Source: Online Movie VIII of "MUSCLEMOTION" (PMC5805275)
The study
The authors present an open-source ImageJ tool that measures changes in pixel intensity between video frames, and test it as a measure of heart muscle movement in cultured cells, engineered tissues, zebrafish and human echocardiograms.

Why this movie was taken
It is an example of filming cells while their electrical activity is recorded. A monolayer of cardiomyocytes derived from human induced pluripotent stem cells is grown on a multielectrode array, which records field potentials. The view is a single greyscale panel, apparently transmitted light, with no fluorescent marker and no labels. The text does not name the opaque black disc and bar; they are probably part of the array. The cell line is not given for this movie, and no drug treatment is mentioned. Frame interval, playback speed and scale are not stated; many frames in the file are repeats.

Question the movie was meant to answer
Does the cell layer on the array move, and if so, where in the field, when, and with what pattern over time?

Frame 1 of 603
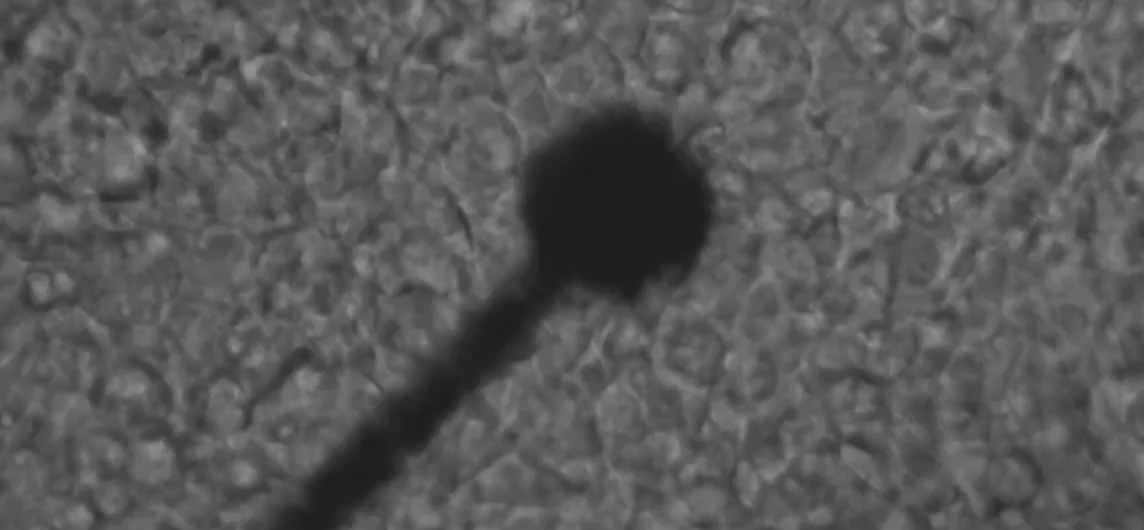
The stem-cell-derived cardiomyocytes form a confluent sheet over the multielectrode array, with refractile borders and rounded profiles packed edge to edge and no bare gaps in view. Contrast here comes only from how cells bend transmitted light, so sarcomeres and junctions cannot be resolved. The opaque disc with its bar is probably a recording electrode and its lead, hiding the cells on top of it and offering a rigid reference against which tissue movement can be judged.

In such cultures generally, some cells depolarise spontaneously and gap junctions pass the action potential to neighbours. Calcium enters through L-type channels, triggers further release from the sarcoplasmic reticulum and lets myosin pull on actin; the cells relax as calcium is pumped away. The electrode senses the extracellular field of the electrical step, whereas filming captures the mechanical one, so together they can test whether excitation is followed by contraction.

One frame cannot show whether the sheet is at rest or mid-beat. It establishes an intact, tightly packed layer reaching the electrode's edge, mechanically positioned for cells to tug on one another. If it beats, cell borders should shift briefly and return while the electrode stays still, perhaps unevenly where adhesion or maturity differs.

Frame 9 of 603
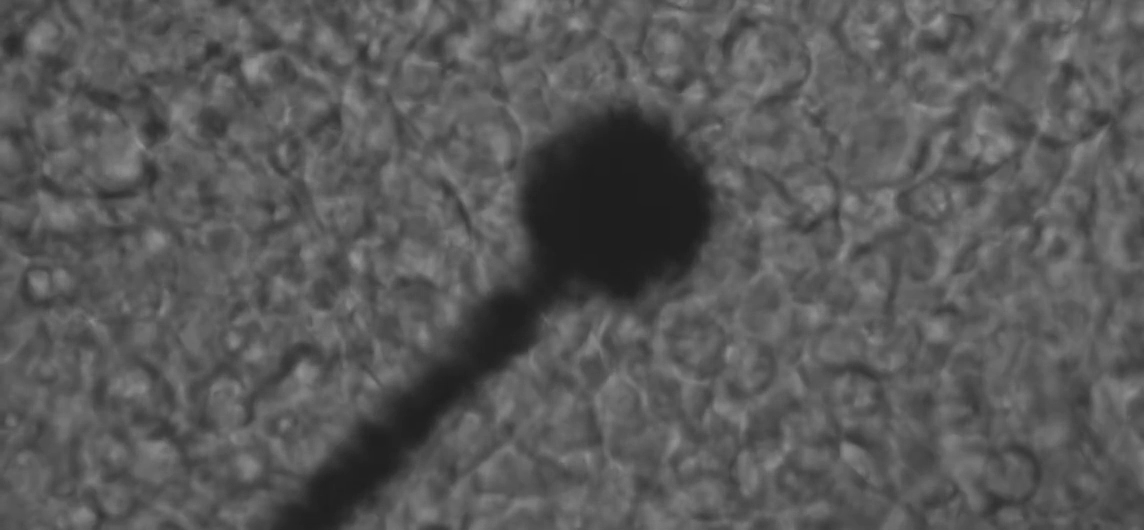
The sheet moves: cardiomyocytes just below and to the right of the electrode are pulled toward it by about a tenth of a cell width, while the electrode stays put, ruling out stage drift. Cells across the lead shift in the same direction by roughly half as much, so the electrode itself is unlikely to be the focus; a common pull through cell junctions, with unequal force or anchorage, fits better. Dark creases and curved borders also appear to the right of the electrode, and the neck of the lead looks narrower, probably because overlying cells change thickness or height and refract light differently; compression may contribute to the sharpening.

Cells held position at first and then shifted between nearby frames, which favours active force over slow crawling, though repeated frames prevent converting this to a speed. This is probably actomyosin shortening after a calcium rise, but without a return or an electrical trace, it could equally be relaxation from a contracted start.

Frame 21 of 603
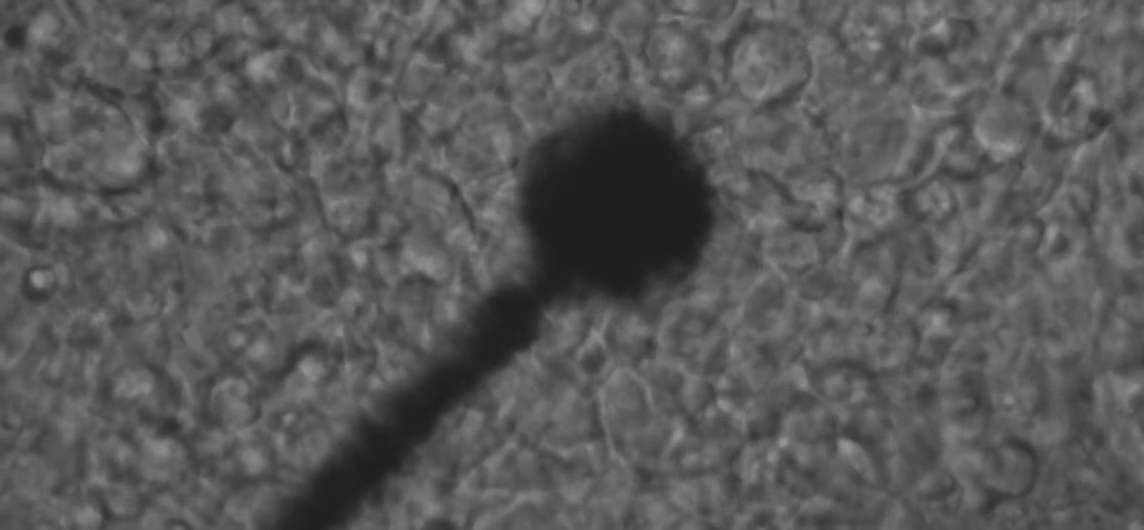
The cardiomyocyte sheet keeps moving in the direction of its first pull but ever more slowly, as if shortening were nearing a plateau; there is no second abrupt pull and no clear return. Cells below the electrode, about a tenth of a cell width from their starting place at the outset, end roughly a sixth to a fifth away. Across the lead, the large cell and the bright pair about double their displacement, carried the same way as the cells below the disc, so both sides are still being dragged together.

Shape changes with position. The bright pair blends into one compact, dark-rimmed spot, a faint dark spot just below the electrode deepens, and up and to its right one cell comes to look rounder and brighter. These cells are probably also changing height or curvature, and so bending light differently. The lead's neck stays narrowed while the disc stays put, which fits overlying tissue acting as a changing lens, although a small focus change or compression could contribute.

A fast pull that decelerates toward a limit is what late shortening would look like, as cross-bridge force comes into balance with stretched neighbours and adhesions. Without a return, relaxation from a contracted start cannot be excluded.

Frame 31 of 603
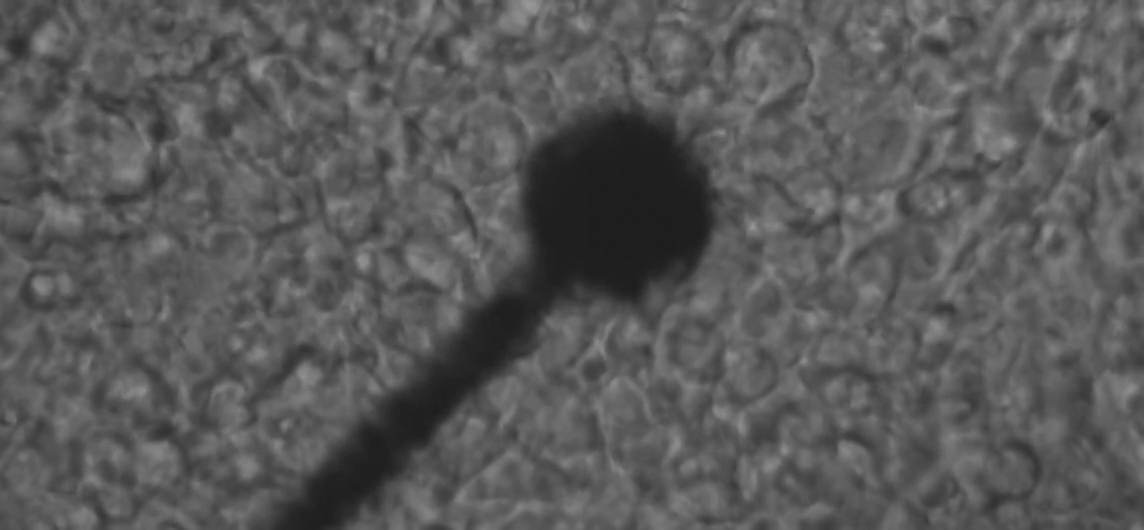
The cardiomyocyte sheet reverses its earlier movement, the first sign that these cells cycle rather than deform in one direction. Displacement peaks, and then the cells below the electrode slide back away from it, recovering about two thirds of the distance they had been pulled. Across the lead, the large cell and the bright pair do not simply retrace their path: they first swing toward the lead by about a tenth of a cell width, and by the end have come back level with their starting place and begun to move away again. The compact, dark-rimmed spot opens back into two lobes, and the cell beyond the electrode that had become round and bright loses its smooth brightness. The disc barely moves, which argues against stage drift, though a focus change could add to the altered outlines.

Because the cells return toward where they began, this is most simply recoil: calcium falls, cross-bridges detach, and stretched junctions and adhesions pull the sheet back. The detour across the lead suggests that force does not fall everywhere at once, so a region still contracting briefly draws relaxing neighbours toward it. The first movement was then probably contraction, although only the field potential could confirm the phase.

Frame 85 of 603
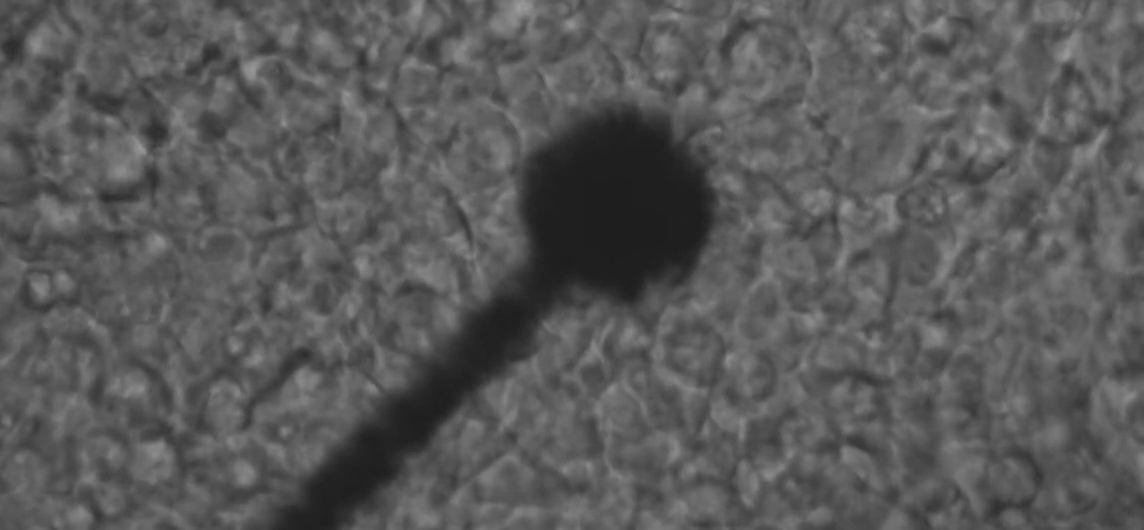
The cardiomyocyte sheet completes its recoil and settles into a long, nearly motionless phase, so its movement now has a pattern of pull, return and rest. Most of the change comes early. Cells below the electrode are almost back in place within the first few file frames, and those across the lead slide the last few percent of a cell width away from it soon after, followed by a slower tail. Across the lead, a sharp dark border between neighbouring cells softens and the adjoining outlines are redrawn, then stay much the same. The dark spot below the disc loses its depth more slowly than the cells recover position, and beyond the electrode a dark-rimmed round cell loses contrast gradually. The electrode hardly moves, although a slight focus change could contribute to the outlines.

The cells come to rest where they lay before the first pull, which makes this probably diastole: calcium has been cleared, cross-bridges have detached, and stretched cells and junctions have recoiled. A fast step with a slow tail is also known from other hiPSC-cardiomyocyte sheets on electrode arrays, where the fast part was attributed to calcium uptake by SERCA and the slow part to extrusion by sodium-calcium exchange (PMC7511828). Beat rate and relaxation time still cannot be read without a frame interval.

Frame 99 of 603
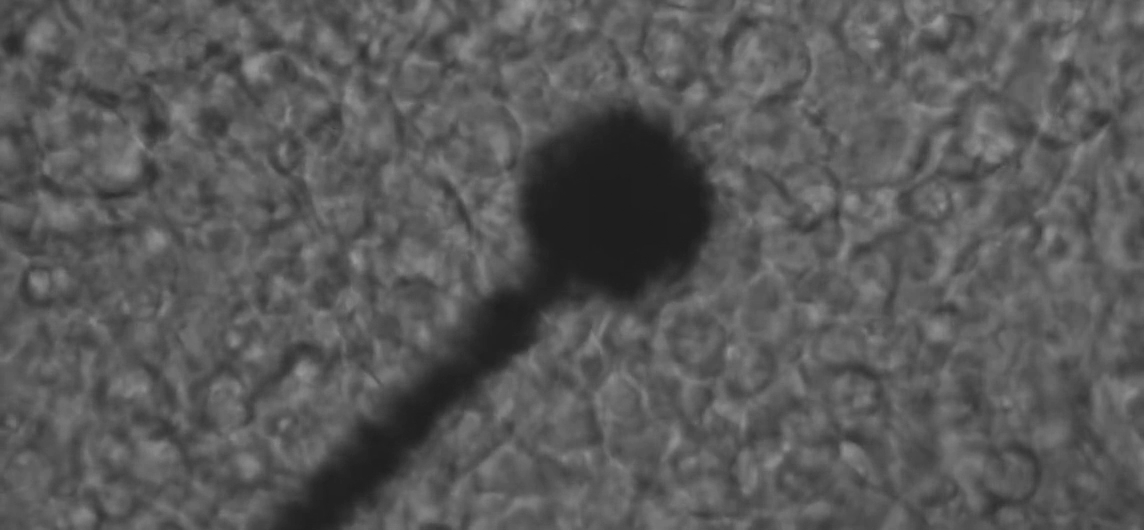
The cardiomyocyte sheet ends its quiet phase and contracts again, so its movement probably recurs as beats separated by rest. The cells hold almost still for most of the interval, then shift abruptly within its last few file frames. Cells below the electrode, including the round ones, are pulled toward it by about a tenth to an eighth of a cell width, and those across the lead are carried the same way, though less far. A dark crease and curved borders return to the right of the electrode, the lead's neck looks narrower again, and a small dark-rimmed spot appears among cells on the far side of the lead. Changes in height or curvature, or a slight focus change, probably add to these outlines, but the main event is movement of the sheet.

A quick departure from a long stable state fits the onset of shortening, probably as calcium released after an action potential lets myosin pull on actin. The direction and the affected cells match the first movement, which supports reading that one as contraction too. The field potential would be needed to confirm this, and the unknown frame interval still prevents reading a beat rate.

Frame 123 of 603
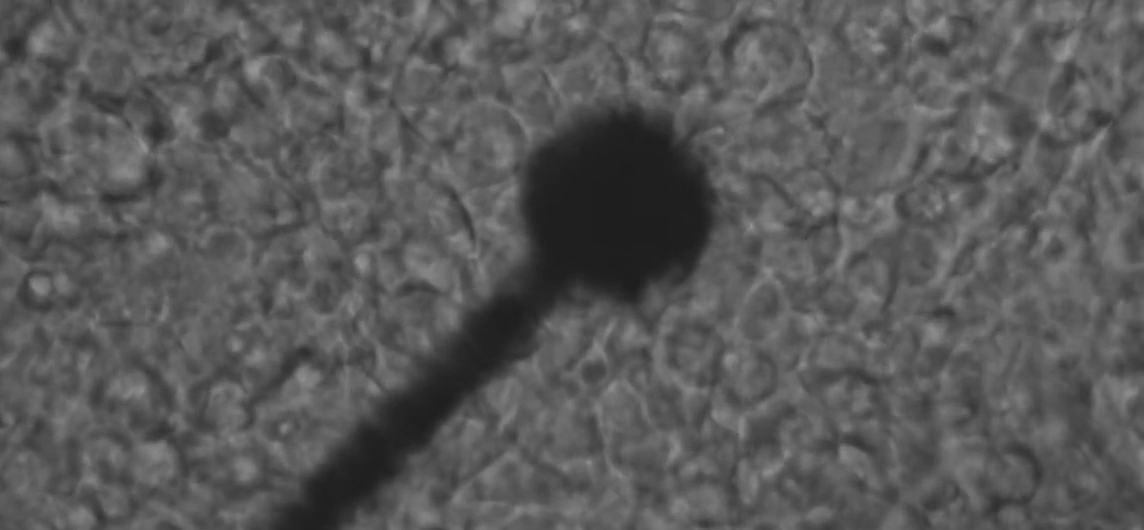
The cardiomyocyte sheet completes the rest of its second contraction and most of the recoil within this interval. Cells below the electrode first creep further toward it, reach a plateau of about a sixth to a fifth of a cell width, then slide back almost to their starting place in the last few file frames. Across the lead, the large cell and the bright pair again move on with the sheet, swing toward the lead, and are returning by the end; the pair closes into a compact, dark-rimmed spot at the plateau and starts to open again. Just below the electrode, a dark spot deepens and is still dark when its neighbours have recovered position. This same sequence followed the first onset, which is hard to explain by random crawling and strengthens the case for a rhythmic beat.

The cells do not finish together. Those below the disc and the bright pair recover first, while those above the disc and beyond it lag by a few file frames; up and to the right of the electrode, one round, smooth cell regains its texture only at the end. Probably cells differ in contraction duration or anchorage, or some are held by neighbours that relax later. Local shape lags position, perhaps because thickness recovers more slowly; a focus change as the layer thickens could contribute.

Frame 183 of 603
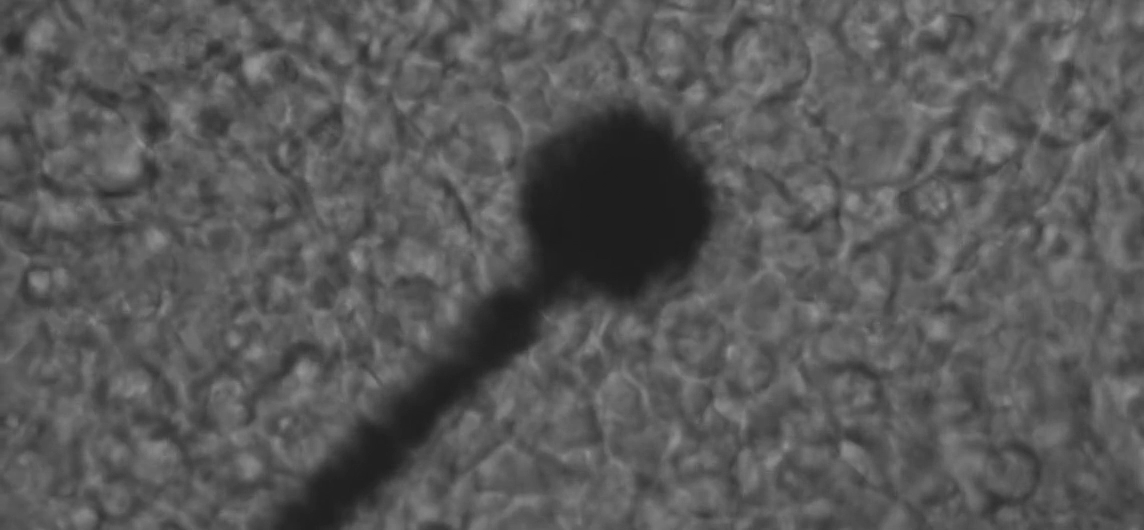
The cardiomyocyte sheet finishes its second cycle, rests, and then starts a third. Early on, the last of the recoil dies away: cells across the lead slide the remaining few percent of a cell width back, the dark spot just below the electrode loses its depth and the compact, dark-rimmed spot across the lead opens. The cells then hold nearly still for most of the interval, until an abrupt change near its end. Cells below the electrode are again pulled toward it by about an eighth of a cell width, and those across the lead are carried the same way. Creases and curved borders return to the right of the electrode, the large cell across the lead regains its dark lower border, and the lead's neck narrows again.

The three onsets fall about 84–90 file frames apart, with the same cells moving in the same direction. This favours spontaneous pacemaking and coordinated contraction over random crawling or a chance focus change. The rest phase is probably diastole, with calcium cleared and the sheet held at its resting length by adhesions and junctions. The unknown frame interval and the missing field-potential trace still leave beat rate and excitation timing unknown.

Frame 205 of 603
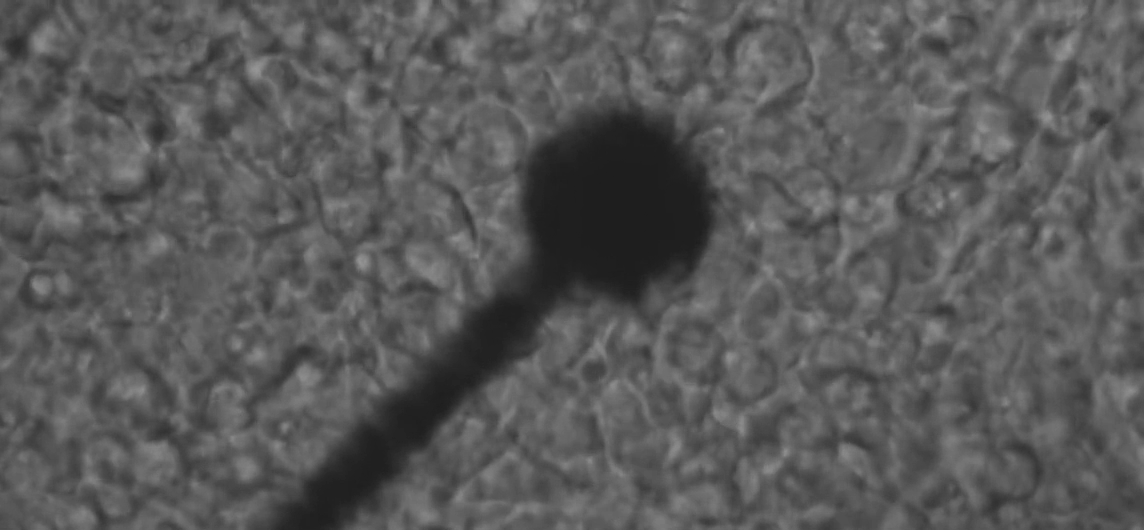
The cardiomyocyte sheet carries its third beat through a slow plateau and into rapid recoil, so the whole cycle recurs, not just its start. Cells below the electrode creep on to about a sixth to a fifth of a cell width, then return most of the way by the end. Across the lead, the large cell and the bright pair move on with the sheet, swing toward the lead by about a tenth of a cell width, and have begun to come back. The bright pair turns compact at the plateau and is two lobes again at the end, the left part of the large cell's dark lower border fades, and a dark spot just below the electrode deepens and persists. Up and to the right of the electrode, one cell is round and smooth during the contraction and regains texture as the sheet recoils.

Recoil is again staggered: cells below the disc are nearly home while those above it still keep about two thirds of their displacement. The same stagger in consecutive cycles favours lasting local differences, probably in anchorage, thickness or contraction duration, over chance. A consistent activation path could give the same order, and without field potentials the two cannot be separated. Recurring focus changes may exaggerate the outline changes.

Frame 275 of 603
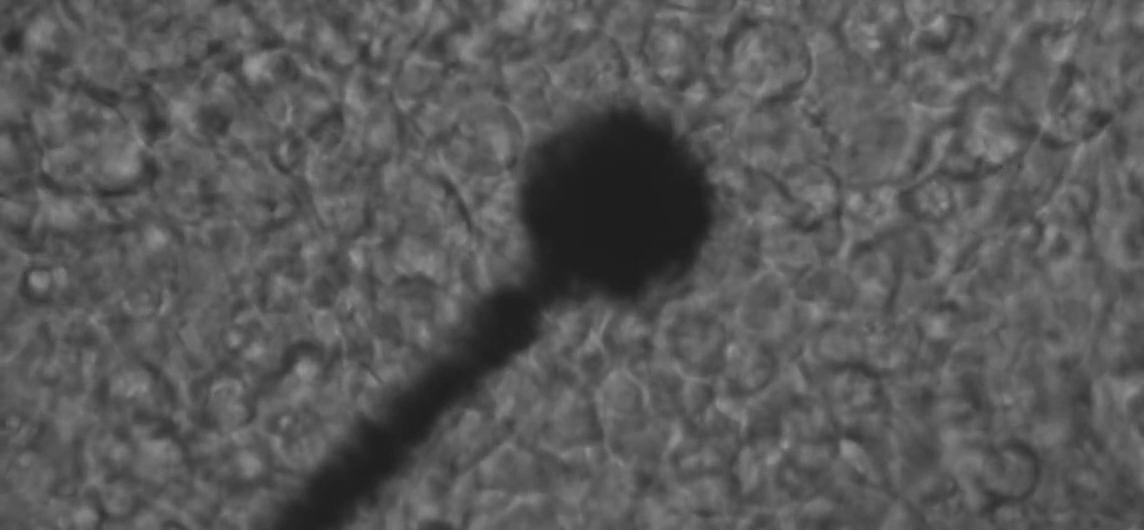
The cardiomyocyte sheet finishes its third beat, rests, and starts a fourth. The rest of the recoil comes early: cells across the lead slide back away from it, those beyond and above the disc follow, and the dark spot below the electrode loses depth more slowly but stays faintly visible through the quiet phase, so it belongs partly to the resting shape of these cells. Then, just before the interval ends, cells below the electrode are pulled toward it by about a seventh to a sixth of a cell width while the disc stays put, and a neighbouring oval cell loses its crisp outline. The cells across the lead are carried the same way, the large one regains its dark lower border, and the lead's neck narrows again.

The pull matches the earlier onsets in direction, so contracting neighbours probably shift this patch the same way each beat, which a focus change alone would not explain. The four onsets fall roughly 84–90 file frames apart, favouring a steady pacemaker within the sheet. The frame interval is unknown, so this cannot become a rate, and without field potentials, excitation before each pull remains inferred.

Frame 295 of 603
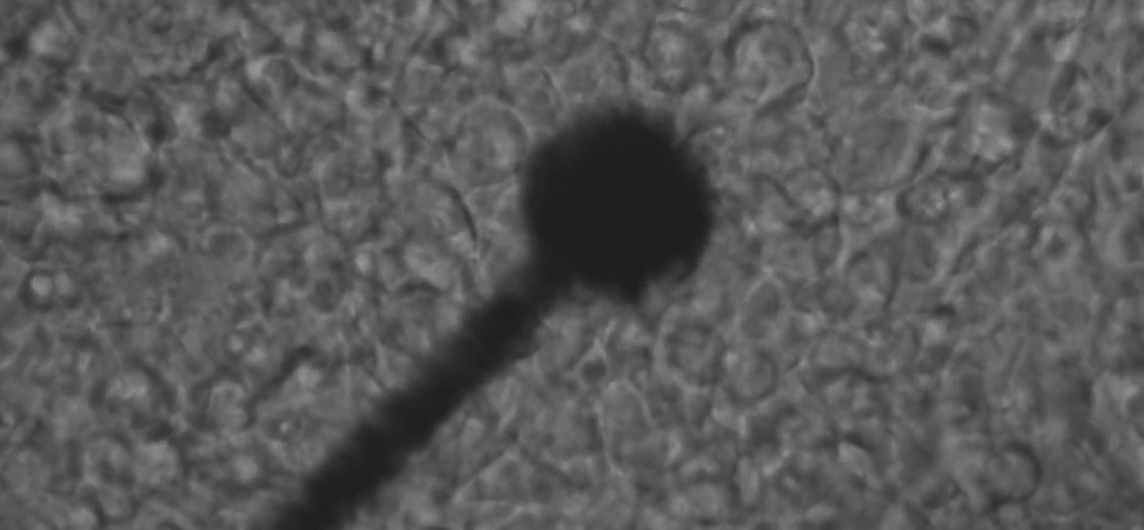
The cardiomyocyte sheet carries its fourth beat from onset through a plateau into rapid recoil, with each region again following its own course. Cells below the electrode creep further toward it and then return almost to their resting place. Across the lead, the large cell and the bright pair first move with them, then swing toward the lead and start back; the pair becomes compact at the plateau and reopens. Up and to the right of the electrode, one cell is smooth and round during the contraction and regains its texture by the end. The dark spot just below the electrode deepens and outlasts the movement, and the lead's neck loses its notch as the tissue over it recovers, although a focus change could contribute.

This repeatability favours fixed local mechanics over an activation delay. In another hiPSC-cardiomyocyte sheet on an electrode array, paced excitation spread at about 0.2 m/s, and spontaneous excitation crossed the sheet in one direction while contraction began at several sites (PMC7511828). A field this small, probably well under a millimetre, should therefore activate within milliseconds, whereas shortening and calcium clearance take hundreds. Differences in anchorage, thickness or passive stretch are likelier, but the field potential is needed to test this.

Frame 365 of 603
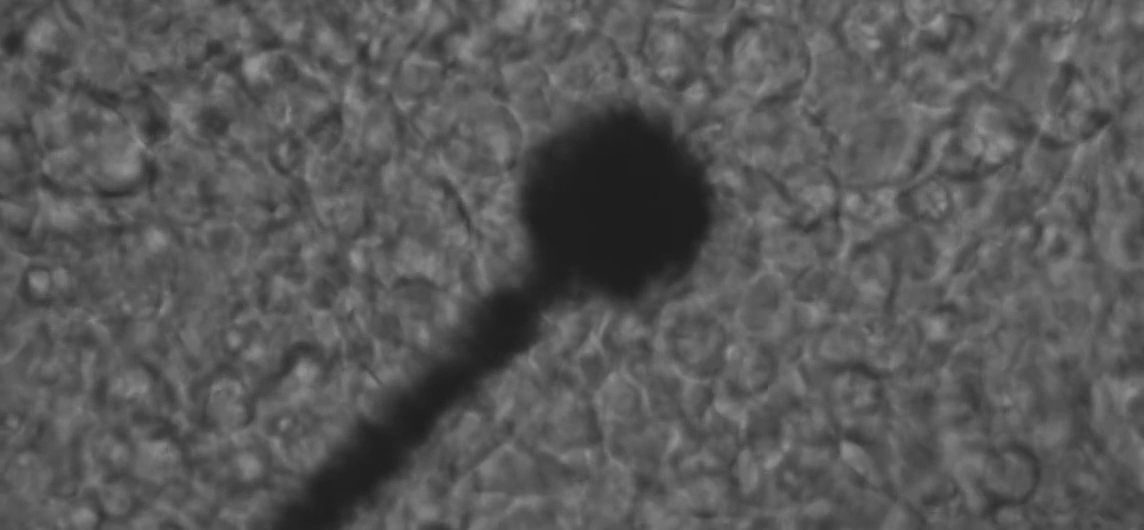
The cardiomyocyte sheet completes its fourth beat, rests, and begins a fifth. The last of the recoil fades early, and the cells hold nearly still until an abrupt change just before the interval ends. Between the disc and the large cell across the lead, a sharp dark cleft softens and is carried sideways past the disc, and a dark arched border below it fades. Creases and curved borders return beyond the electrode.

Cells below the electrode are pulled toward it by about an eighth of a cell width, while those across the lead move away from the lead in roughly the same direction. So the electrode is not the focus of the pull; more likely, stronger or better-anchored cells farther out drag both patches the same way through their junctions. Five onsets spaced about 84–93 file frames apart strengthen the case for regular pacemaking, with calcium-triggered shortening followed by relaxation and diastolic rest, although the field potential remains unseen.

